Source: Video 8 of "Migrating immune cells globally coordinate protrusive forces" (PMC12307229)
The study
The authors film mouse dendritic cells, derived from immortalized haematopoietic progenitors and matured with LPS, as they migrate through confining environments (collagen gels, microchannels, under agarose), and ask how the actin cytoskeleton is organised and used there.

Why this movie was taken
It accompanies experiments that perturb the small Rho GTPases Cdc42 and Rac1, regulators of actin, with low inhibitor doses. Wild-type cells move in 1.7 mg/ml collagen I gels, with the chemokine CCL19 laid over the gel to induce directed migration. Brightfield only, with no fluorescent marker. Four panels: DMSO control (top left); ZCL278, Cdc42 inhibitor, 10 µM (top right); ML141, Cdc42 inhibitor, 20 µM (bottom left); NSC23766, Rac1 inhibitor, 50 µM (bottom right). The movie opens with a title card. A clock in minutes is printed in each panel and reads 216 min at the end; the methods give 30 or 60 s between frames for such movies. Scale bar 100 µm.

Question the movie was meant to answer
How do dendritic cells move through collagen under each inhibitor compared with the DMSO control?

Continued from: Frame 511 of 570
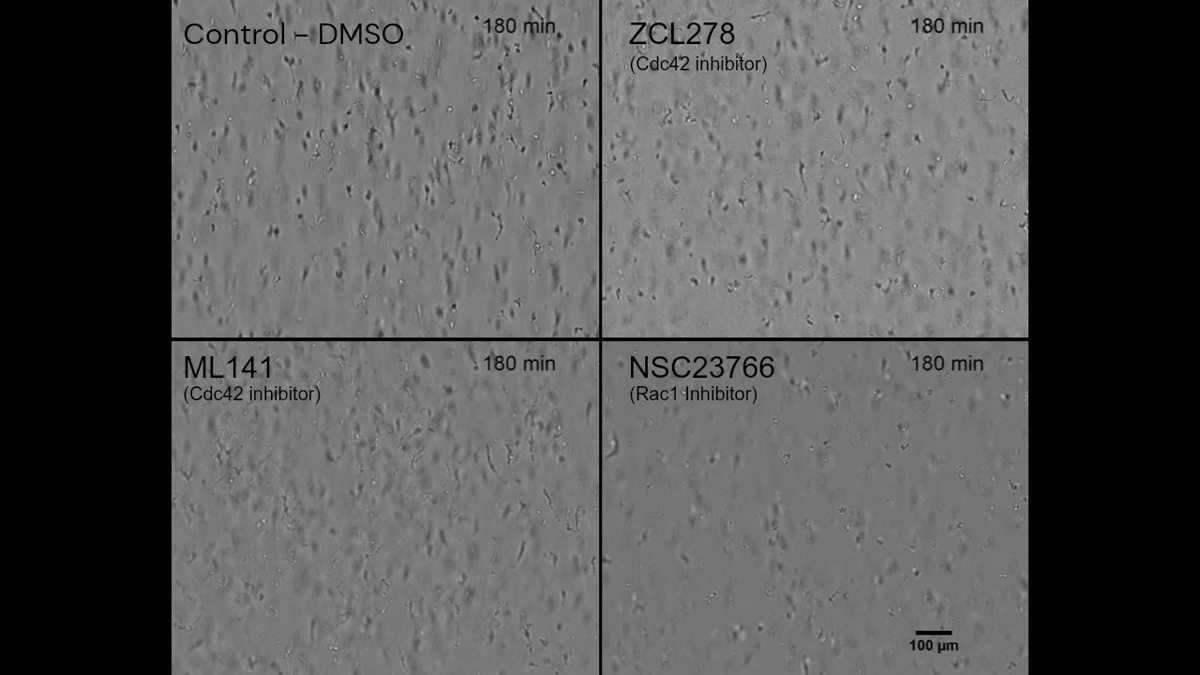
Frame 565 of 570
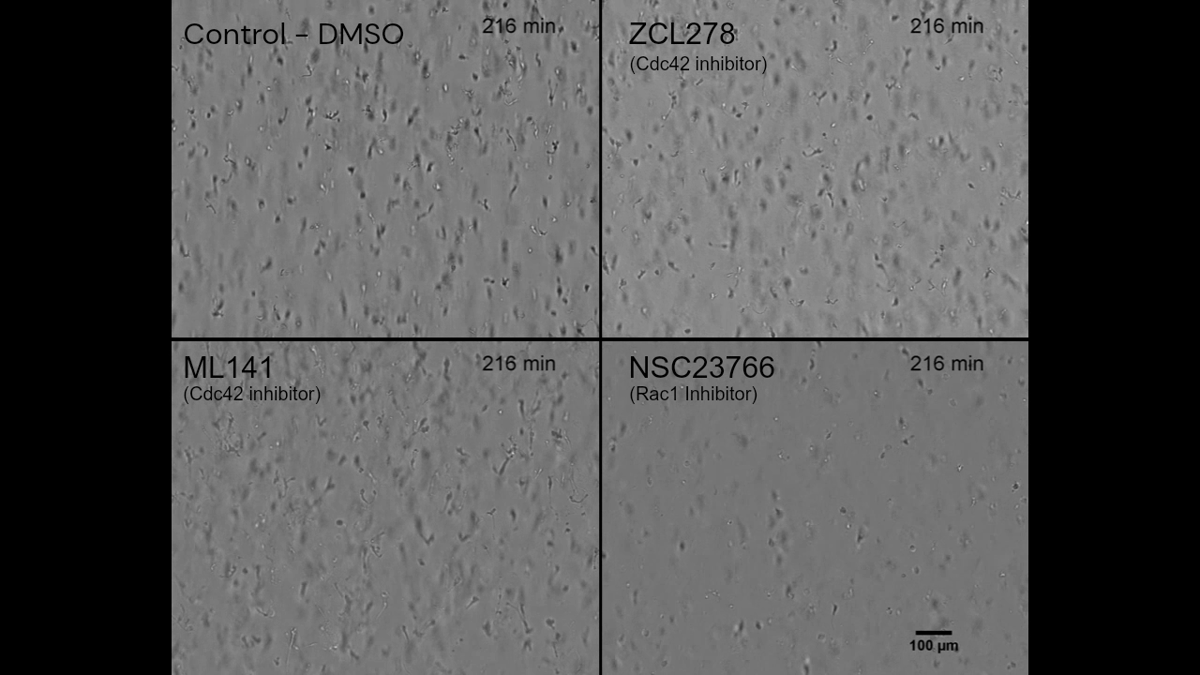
The dendritic cells are still migrating on their common heading as the movie ends, and the clearest contrast is how many stay put. More than four in five DMSO and ZCL278 cells cover over 15 µm in 20 min, about two thirds of ML141 cells, and fewer than a third with NSC23766. Typical net speeds are about 1.7, 1.5, 1.3 and 0.4 µm/min, so the Cdc42-inhibited cells have nearly closed the gap while the Rac1-inhibited cells have not.

The thin, drawn-out DMSO form is gone by 216 min, so its rear probably came free, unless it left focus. The pale, many-armed material stays near its site for much of the hour, which now favours a stalled cluster or successive cells reusing one path over a single cell choosing between fronts. In ZCL278 a sinuous group near the leading edge of the field disperses and branched cells appear elsewhere; ML141 still has many long, forked cells.

With NSC23766 a loose central group keeps nearly the same positions from 180 to 216 min. One stationary cell changes from a knobbly outline to a smooth, round one, and another pulls in a long arm and stays compact. Fewer than half of the cells discernible at the start remain. Weak Rac1-driven protrusion could lengthen pauses, but some of these cells look as if they are failing, so the low speed cannot be put down to actin regulation alone.

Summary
Mature dendritic cells cross collagen by pushing actin-driven protrusions into pores, settling on one front, then contracting the rear to bring the body through. CCL19 sensed through CCR7 should bias the choice of front, while Cdc42 and Rac1 help organise the actin behind it. This mechanism comes from other work, since brightfield shows only shape and position.

At 0 min many focused cells were compact, and over the first 8 min nearly all stayed within about a cell length. By 34-36 min cells in all four conditions had become elongated, hooked or forked, and DMSO cells had begun to drift towards one side of the field. From 36 min moving cells in every condition took that same heading while fixed bodies stayed put, which fits chemotaxis towards CCL19. DMSO cells paused too: one held a V shape from 108 to 124 min and was gone by 132 min. Migration continued to 216 min, with long, forked cells common in ML141 and the NSC23766 field visibly sparser.

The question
Cells under all three inhibitors polarise, protrude and steer as DMSO cells do, but fewer of them travel and they travel more slowly. From 36 to 216 min typical net speed over 20 min was about 1.8 µm/min in DMSO, 1.3 in ZCL278, 1.0 in ML141 and 0.4 in NSC23766, and 83, 77, 59 and 38% of cells covered more than 15 µm in 20 min. Among cells that did move, speeds were closer: about 2.0, 1.4, 1.6 and 1.2 µm/min. For the Cdc42 inhibitors this supports the authors' slight decrease, and the gap narrows with time (compare 84 and 216 min). The NSC23766 field shows more than a slight slowing, but many of its cells are round and stationary and may be unhealthy. Each condition is one field, and sharper cells are tracked best, so the ranking is firmer than the sizes. Branching is not a clear Cdc42 signature, as DMSO and ZCL278 cells also fork.

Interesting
First, shape change precedes directed travel, and DMSO cells take up the heading before 34 min, earlier than ZCL278 or ML141 cells. Gradients in collagen need at least 30 min to stabilise (PMC9395945), so all may be waiting for CCL19, with lower Cdc42 activity delaying the response. I am confident of the order but not the cause, because gradients may form at different rates in different gels. A fluorescent CCL19 and tracking with and without it would separate these.

Second, ML141 and ZCL278 may slow cells differently: ML141 mainly leaves more cells not travelling, ZCL278 mainly slows those that move. The drugs may inhibit Cdc42 to different degrees, or ML141 may act off target. My confidence is moderate, as focus and starting state differ between fields. Active-Cdc42 assays, dose series and partial Cdc42 knockdown would test it.

Third, fewer than half as many cells are discernible with NSC23766 by 216 min as at 0 min, while DMSO and ML141 numbers hold and ZCL278 falls modestly. Small fixed debris stays sharp late in the movie, which argues against focus drift, and most tracked cells vanish within the field rather than at its leading edge. Cells may leave the imaged depth or die. The thinning is clear, its cause unknown. Three-dimensional tracking with a viability dye would distinguish these.

